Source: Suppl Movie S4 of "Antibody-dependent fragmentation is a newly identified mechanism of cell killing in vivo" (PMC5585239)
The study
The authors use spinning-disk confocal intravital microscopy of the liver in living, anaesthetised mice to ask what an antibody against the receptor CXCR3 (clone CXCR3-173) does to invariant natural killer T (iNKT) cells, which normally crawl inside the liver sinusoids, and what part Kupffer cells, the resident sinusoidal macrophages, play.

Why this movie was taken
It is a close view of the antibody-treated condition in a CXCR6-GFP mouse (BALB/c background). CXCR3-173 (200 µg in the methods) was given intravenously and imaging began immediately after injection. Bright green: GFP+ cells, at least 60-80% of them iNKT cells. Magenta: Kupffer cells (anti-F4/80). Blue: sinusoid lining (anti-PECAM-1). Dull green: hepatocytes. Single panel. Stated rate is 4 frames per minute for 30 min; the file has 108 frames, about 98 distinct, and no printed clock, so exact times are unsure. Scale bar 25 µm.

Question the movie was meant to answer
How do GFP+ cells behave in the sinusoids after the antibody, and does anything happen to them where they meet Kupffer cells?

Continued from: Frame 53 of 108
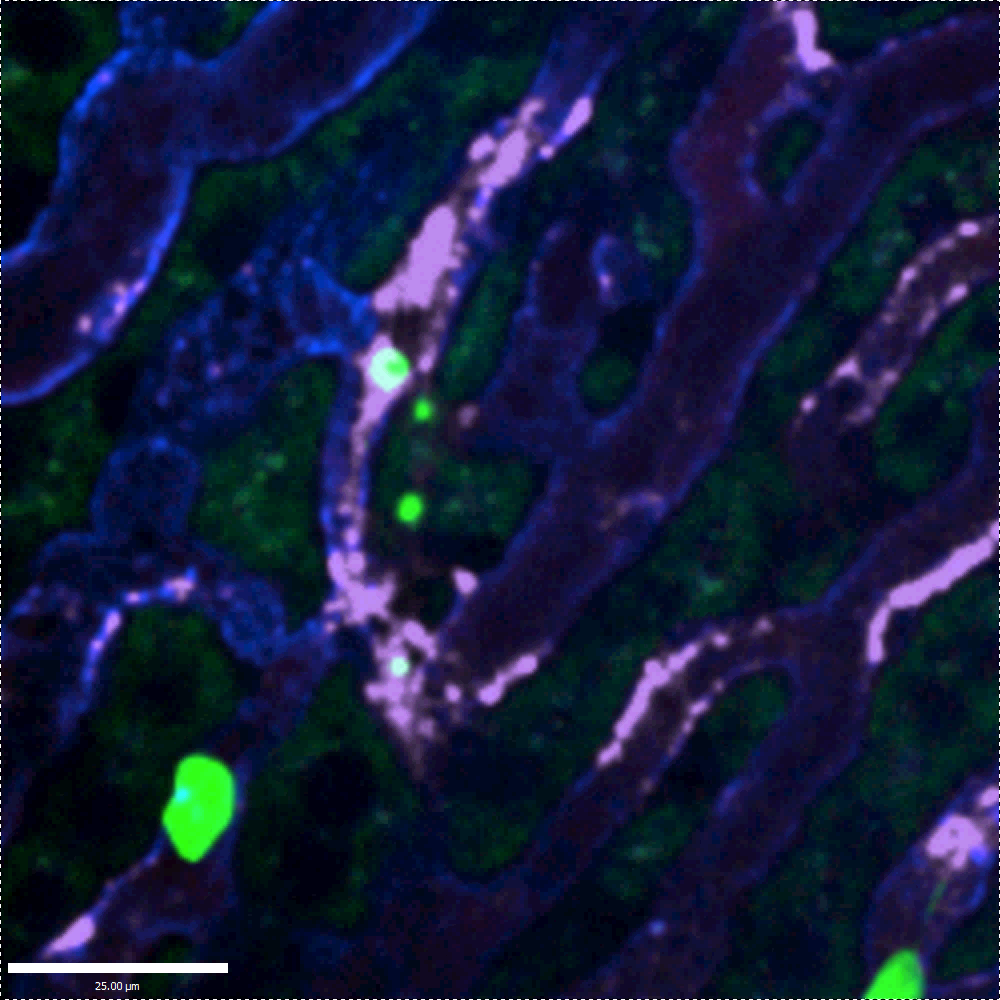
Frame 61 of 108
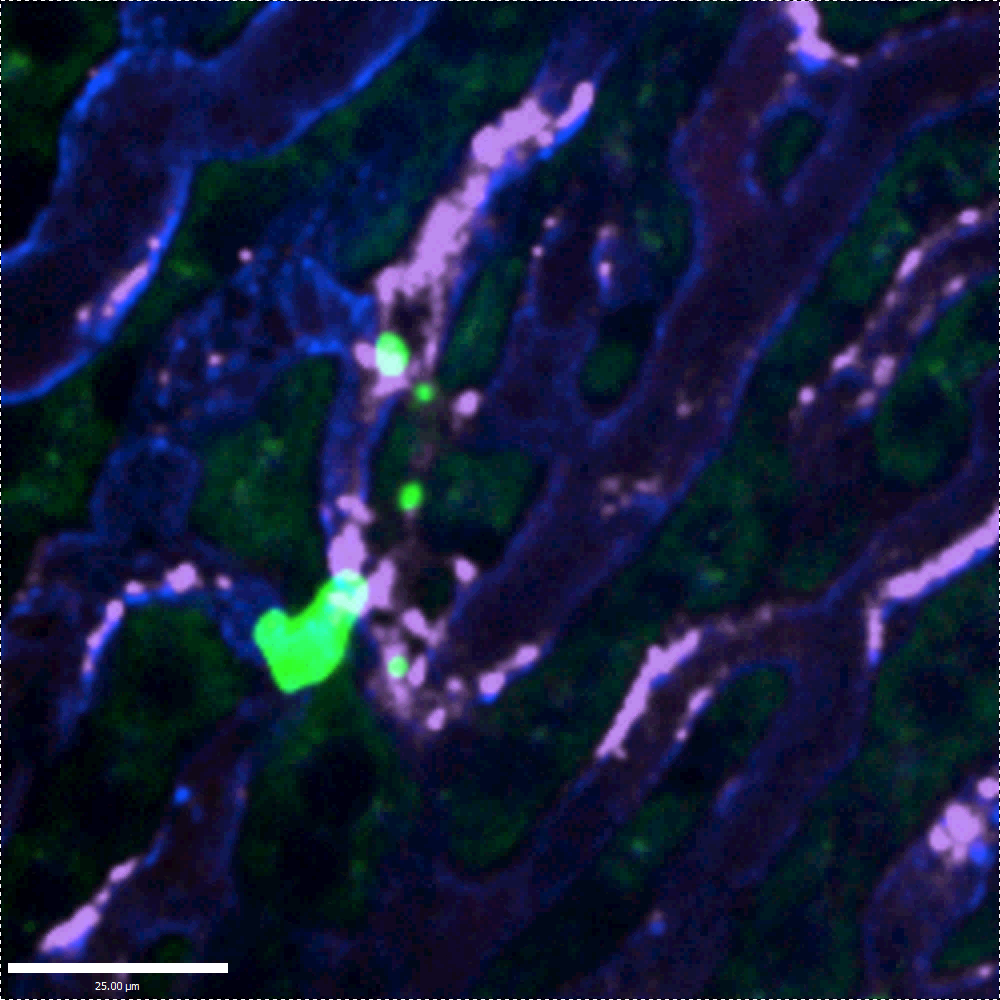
The donor lymphocyte returns to Kupffer cell territory and engages it again, this time with its front. It crawls about 22 µm up the sinusoid, roughly 11 µm/min at the stated rate, showing that losing its rear fragment has not exhausted its motility. At the junction its leading edge splits into two lobes, as competing actin protrusions would. In the last step, the lobe facing the lower Kupffer cell extends about 4 µm and overlaps F4/80 signal, while the other lobe persists in the side branch. The lymphocyte is probably probing both routes, but adhesion or Fc-receptor binding could be stabilising this arm. Contact has only just begun, so capture is not shown; F4/80 patches elsewhere shift too, so a focus change may contribute to the overlap.

Both Kupffer cells retain their GFP+ material without clear shrinkage, so digestion remains unsupported. The cell at the lower edge leaves without visible GFP remaining on the F4/80+ patch, weakening the idea that its strand was a lasting tether.

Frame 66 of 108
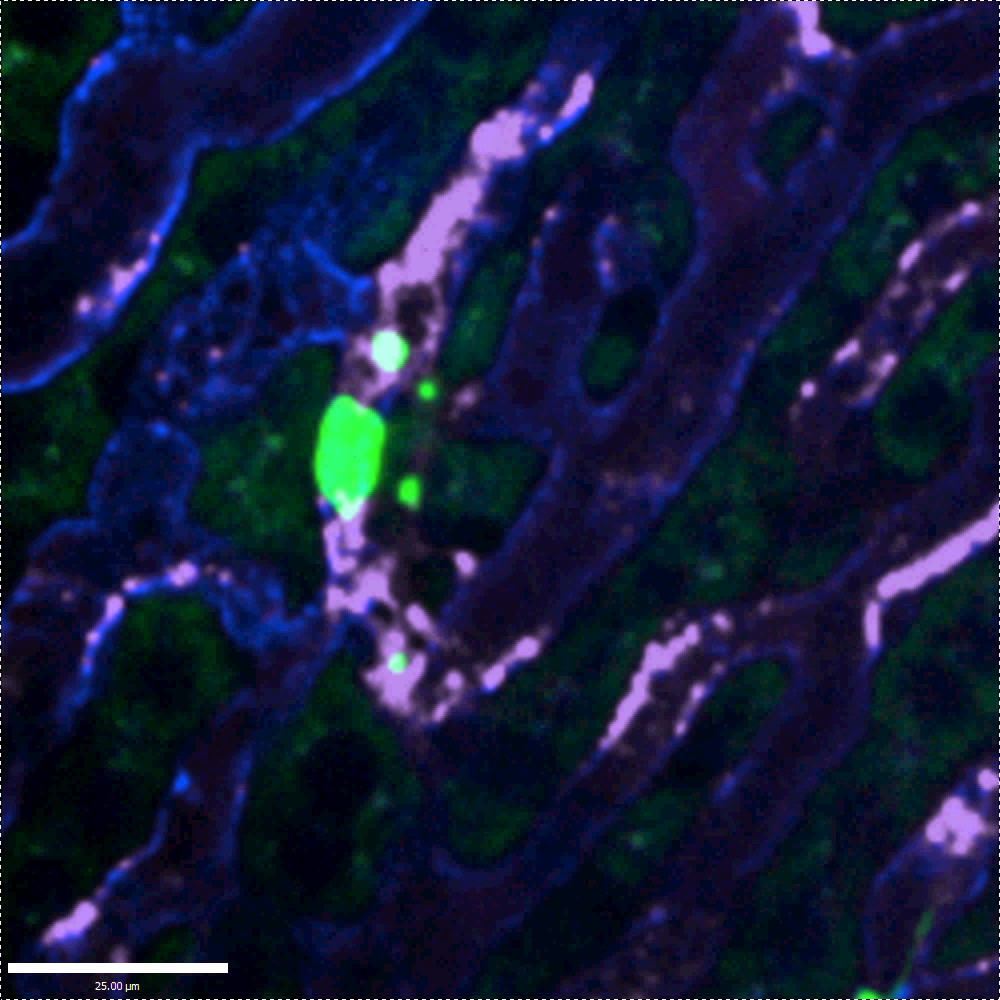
The donor lymphocyte commits to the route past the lower Kupffer cell and crawls back toward the upper one, which still holds its lost piece. The competing lobe in the side branch is retracted almost at once, as expected when one actin-driven front wins and myosin pulls in the other. F4/80 overlap begins at the cell's front, spreads over much of its body, then shifts to its rear. The lymphocyte is therefore probably sliding along macrophage membrane rather than being engulfed, so the earlier front contact was not capture.

It covers about 21 µm, near 17 µm/min at the stated rate, slower during the broad overlap and fastest in the last step. Its tapered rear still touches the lower macrophage, without a visible new fragment. Its front now lies about 3 µm from the retained piece, bordering F4/80 signal, so a second engagement is possible but not shown.

The retained sphere keeps its size; its fuller F4/80 overlap fits enclosure, though a focus change could contribute. Another GFP+ cell is just entering at the lower edge.

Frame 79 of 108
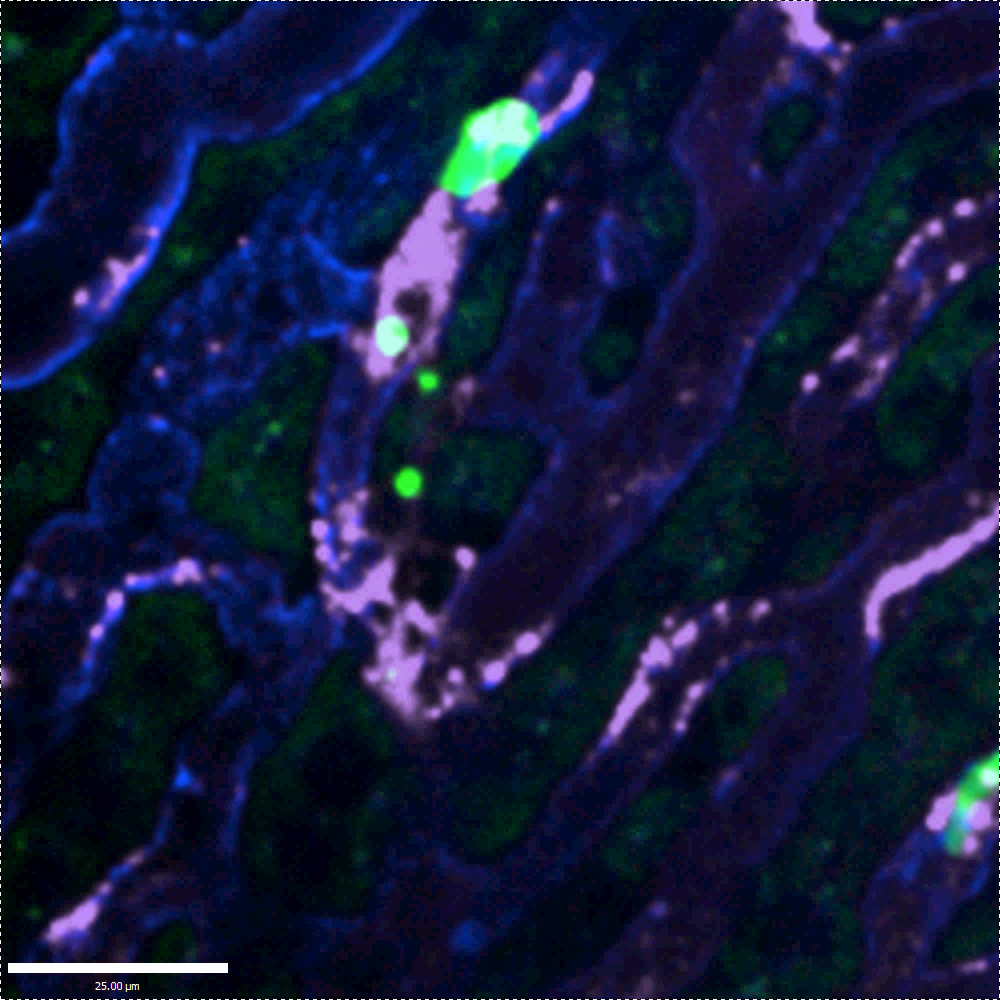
The donor lymphocyte meets the macrophage that stripped it a second time and gets away without visible loss. Its front reaches the retained piece, its body passes over or beside it, and it emerges beyond with the GFP+ sphere left behind, unchanged in size. The cell then crawls along the length of the upper Kupffer cell, about 38 µm in all (roughly 12 µm/min at the stated rate), with broad F4/80 overlap, slowing in the last step. The earlier grip is therefore not simply repeated on contact; perhaps less antibody remains on its membrane, or the macrophage's Fc receptors are occupied, but neither is measured.

The sphere stays put as the cell slides by, which favours firm holding or enclosure. The lower macrophage's GFP spot fades, brightens and fades again while the nearby specks stay bright. This flicker suggests small focus changes, perhaps with F4/80 signal over it, rather than steady acid quenching or degradation.

The new arrival, probably the earlier newcomer returning, threads back through its F4/80+ patch. It squeezes into two lobes joined by a narrow waist, as a lymphocyte does when its body is forced through a tight gap, and most of it comes out on the far side. It is still moving, so this is passage rather than capture.

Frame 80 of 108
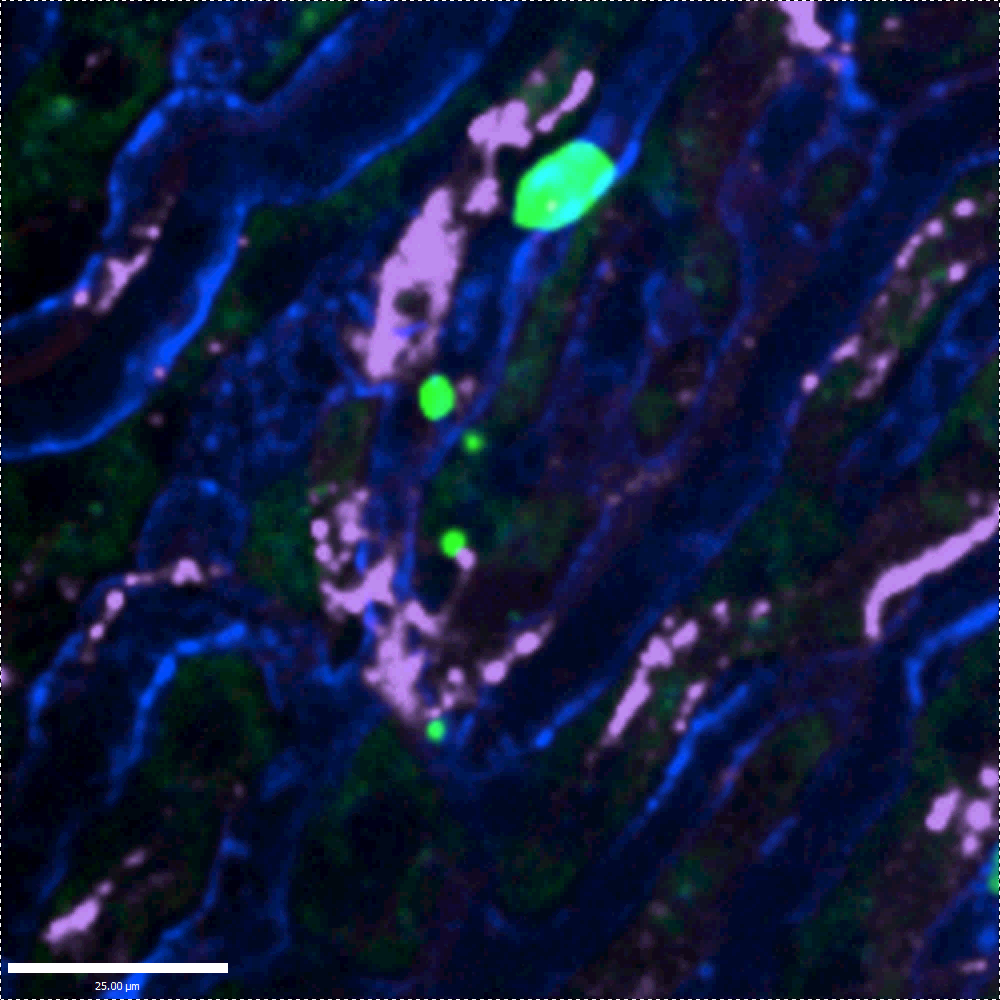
The lymphocyte keeps crawling away from the upper Kupffer cell's main body, and that macrophage has not expelled its piece. Endothelium, hepatocytes and every small GFP+ body move together by about 8-9 µm while F4/80 stays fixed. This is tissue movement between channel acquisitions, so F4/80 contacts and gaps cannot be read here. Once that common shift is removed, the sphere keeps its place relative to the specks and its size of about 4-5 µm, while the lymphocyte gains roughly 4 µm up its sinusoid (near 16 µm/min at the stated rate), without a trailing neck or new fragment. The slowing was therefore not arrest.

The specks travel with the tissue, so they are anchored to it rather than floating free. The lower GFP spot is again clear and bright now that it lies clear of the F4/80 image, so its fading did not mark loss of GFP. GFP+ material thus persists with no evidence of digestion. The newcomer is carried almost out of view by the shift.

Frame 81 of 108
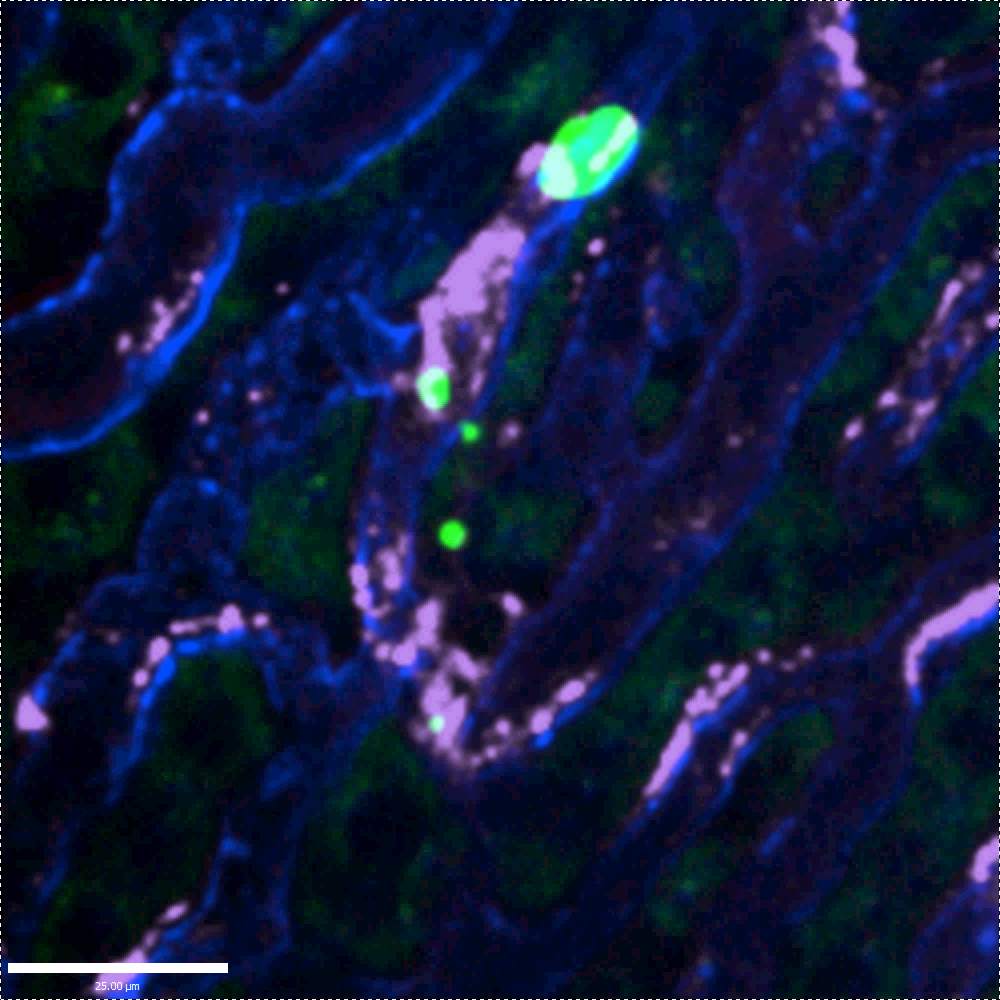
The Kupffer cells still hold both GFP+ pieces: F4/80 has now moved about 7 µm to rejoin the already shifted tissue, while the endothelium barely moves. With the channels close to register again, contacts can be read cautiously. The sphere sits at the end of the upper macrophage's arm, with F4/80 over much of it and no change in size, as expected for a held or partly enclosed fragment. The bare sphere in the previous frame was therefore not expulsion. The lower spot looks pale beneath F4/80 again after shining clearly outside it, which argues against digestion. The two specks between them carry little F4/80, yet they travelled with the tissue, so they are probably held by a process too thin or dim to show well, or by the vessel wall.

The donor lymphocyte keeps crawling, gaining about 4 µm relative to these bodies (near 16 µm/min at the stated rate). F4/80 overlaps its rear and streaks its front, yet it stays compact, without a stretched neck, so it is probably sliding along a macrophage process. The newcomer is out of view.

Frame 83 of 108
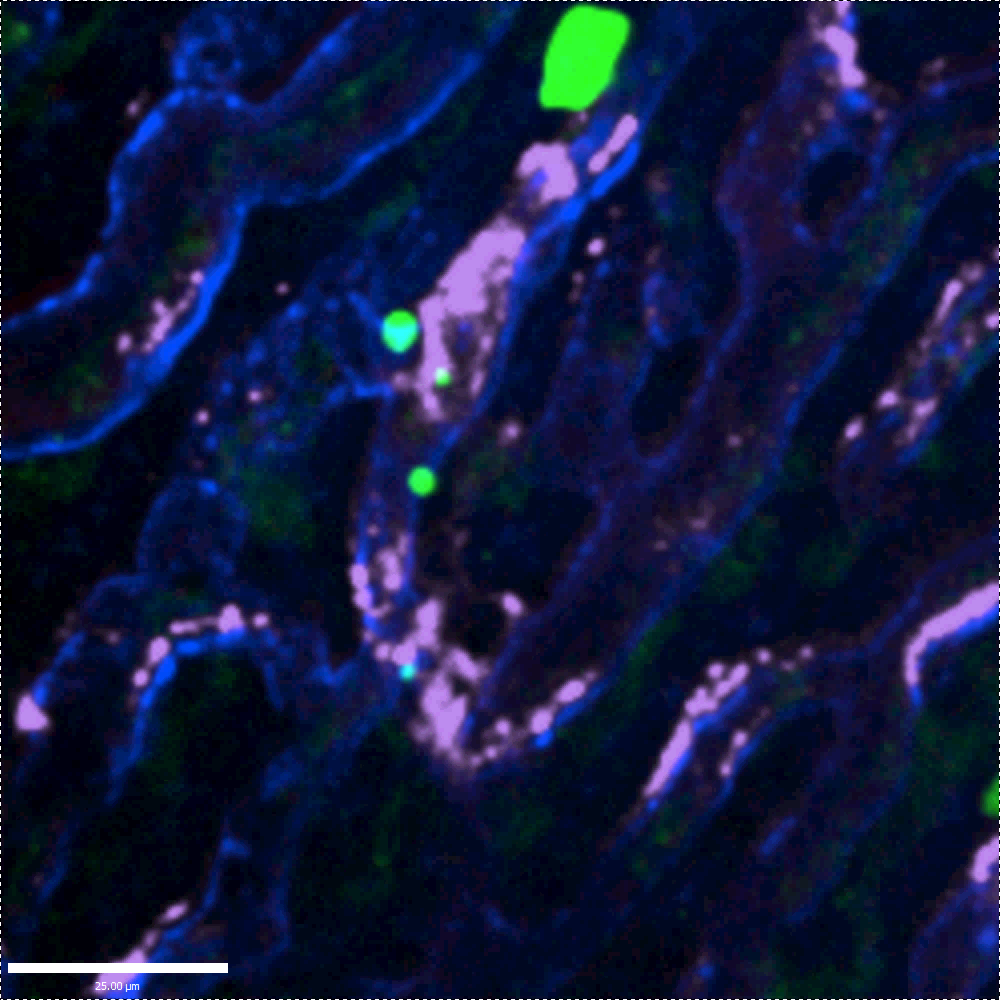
The Kupffer cells have not released their pieces: the sphere, both specks and the lower spot all move about 7 µm in the same direction, keeping their size and spacing. PECAM-1 and F4/80 stay fixed because neither is refreshed here, so this is tissue motion recorded only in the GFP channel, and contacts cannot be read again. The sphere's apparent exit from the macrophage arm is therefore not expulsion, nor is the upper speck's new F4/80 overlap uptake.

The donor lymphocyte is still migrating under its own power. Relative to the retained pieces it gains about 5 µm (roughly 11 µm/min at the stated rate), slower in the second step. It stays compact, with a blunt rear and no trailing GFP, so no second stripping is visible. A GFP+ cell enters at the field margin, probably the newcomer carried back by the shift, just beyond the F4/80+ patch it had threaded.

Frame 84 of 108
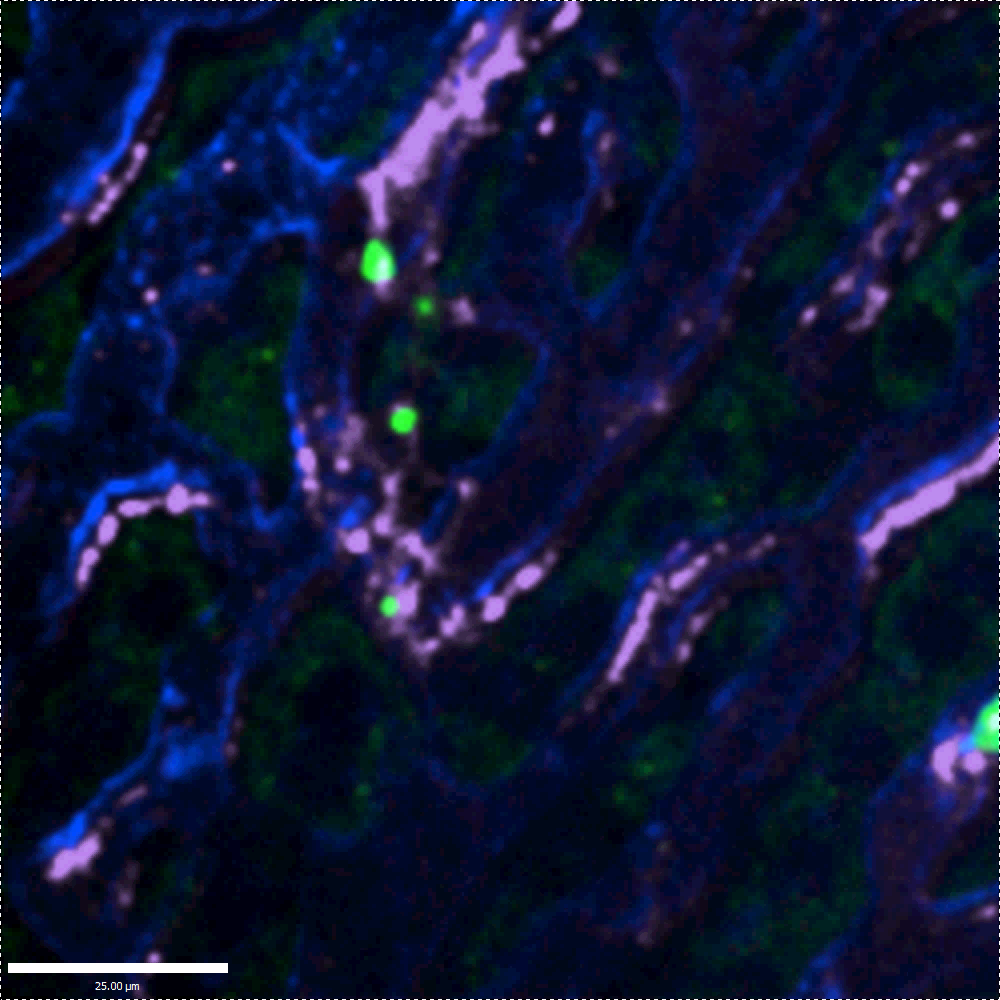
The upper Kupffer cell still holds the torn piece. All channels are fresh together here, so contacts can be read again: the GFP+ sphere sits at the tip of the macrophage's arm, with F4/80 over part of it, and it stays 4-5 µm across, fitting stable retention without visible digestion. The lower spot lies at the edge of its Kupffer cell. The upper speck loses its F4/80 overlap, as expected if that overlap was misalignment; its dimming is probably a focus change.

F4/80 and PECAM-1 refresh out of their usual rhythm in this step, so frames are probably missing, about 2 min if the rhythm held. The shifts of about 8 µm in GFP bodies, 14 µm in F4/80 and 20 µm in PECAM-1 are then tissue movement accumulated since each channel was last taken, not macrophage crawling.

The donor lymphocyte has left the field, further than the tissue shift alone would carry it, so it kept migrating, and it leaves no new fragment. The GFP+ cell at the margin has stayed near the same F4/80+ patch and borders it, although in 2 min a crawling cell should cover about 20 µm. It may be held there, but contact alone does not demonstrate capture.

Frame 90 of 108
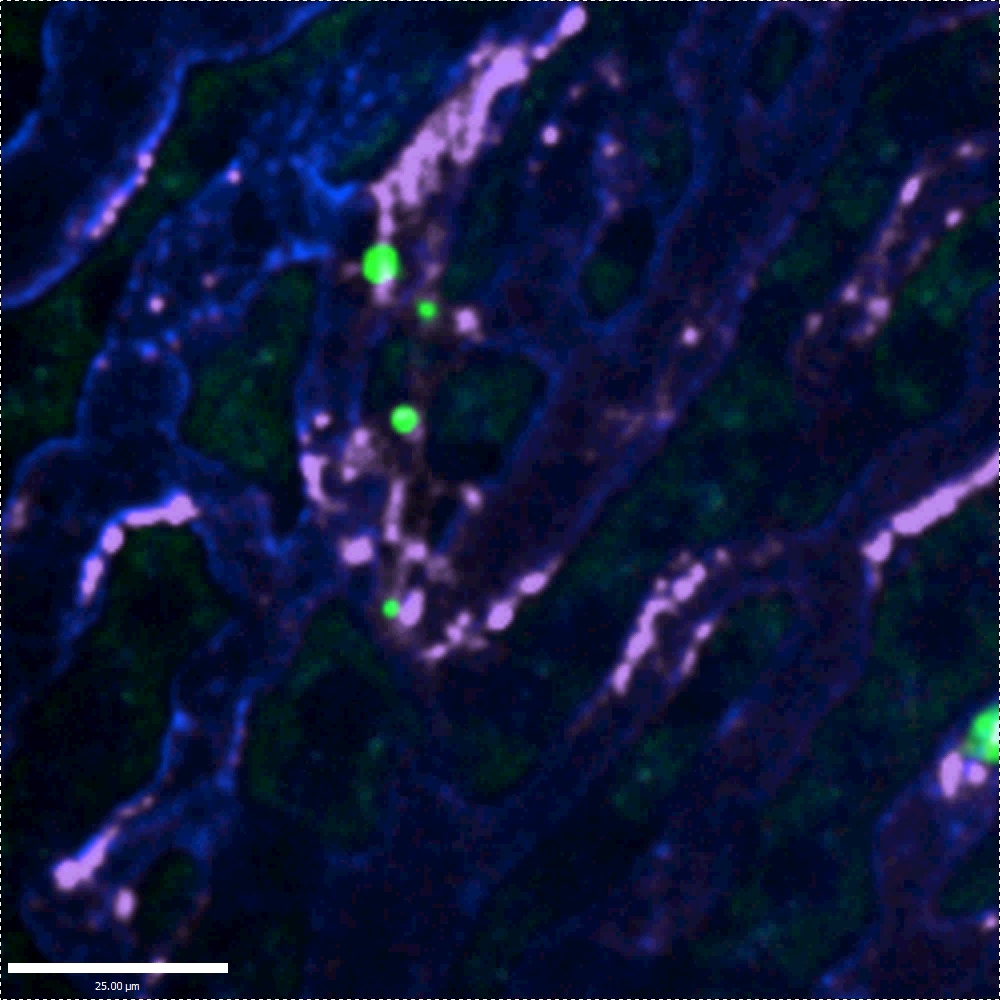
The Kupffer cells keep holding their GFP+ material, with no sign of release or digestion. The torn piece remains at the tip of the upper macrophage's arm, 4-5 µm across and still overlapping F4/80 on its lower side. F4/80 and PECAM-1 look unrefreshed for most of the interval, then update in turn; the piece still sits on the arm afterward, supporting real retention. A phagosome or a tightly held surface fragment would both fit.

The two specks and the lower spot also hold their places, within about 1 µm. Loose debris should drift or wash away in a perfused sinusoid, so these bodies are probably anchored to macrophage membrane or the vessel wall. The upper speck brightens again, which supports a focus change as the cause of its dimming.

The GFP+ cell at the margin is nearly stationary beside F4/80, moving only about as much as its neighbour. It may be arrested there, but most of it is out of view. The donor lymphocyte does not return. F4/80 patches near the lower spot rearrange into a longer strand, from process remodelling or a slight focus change.

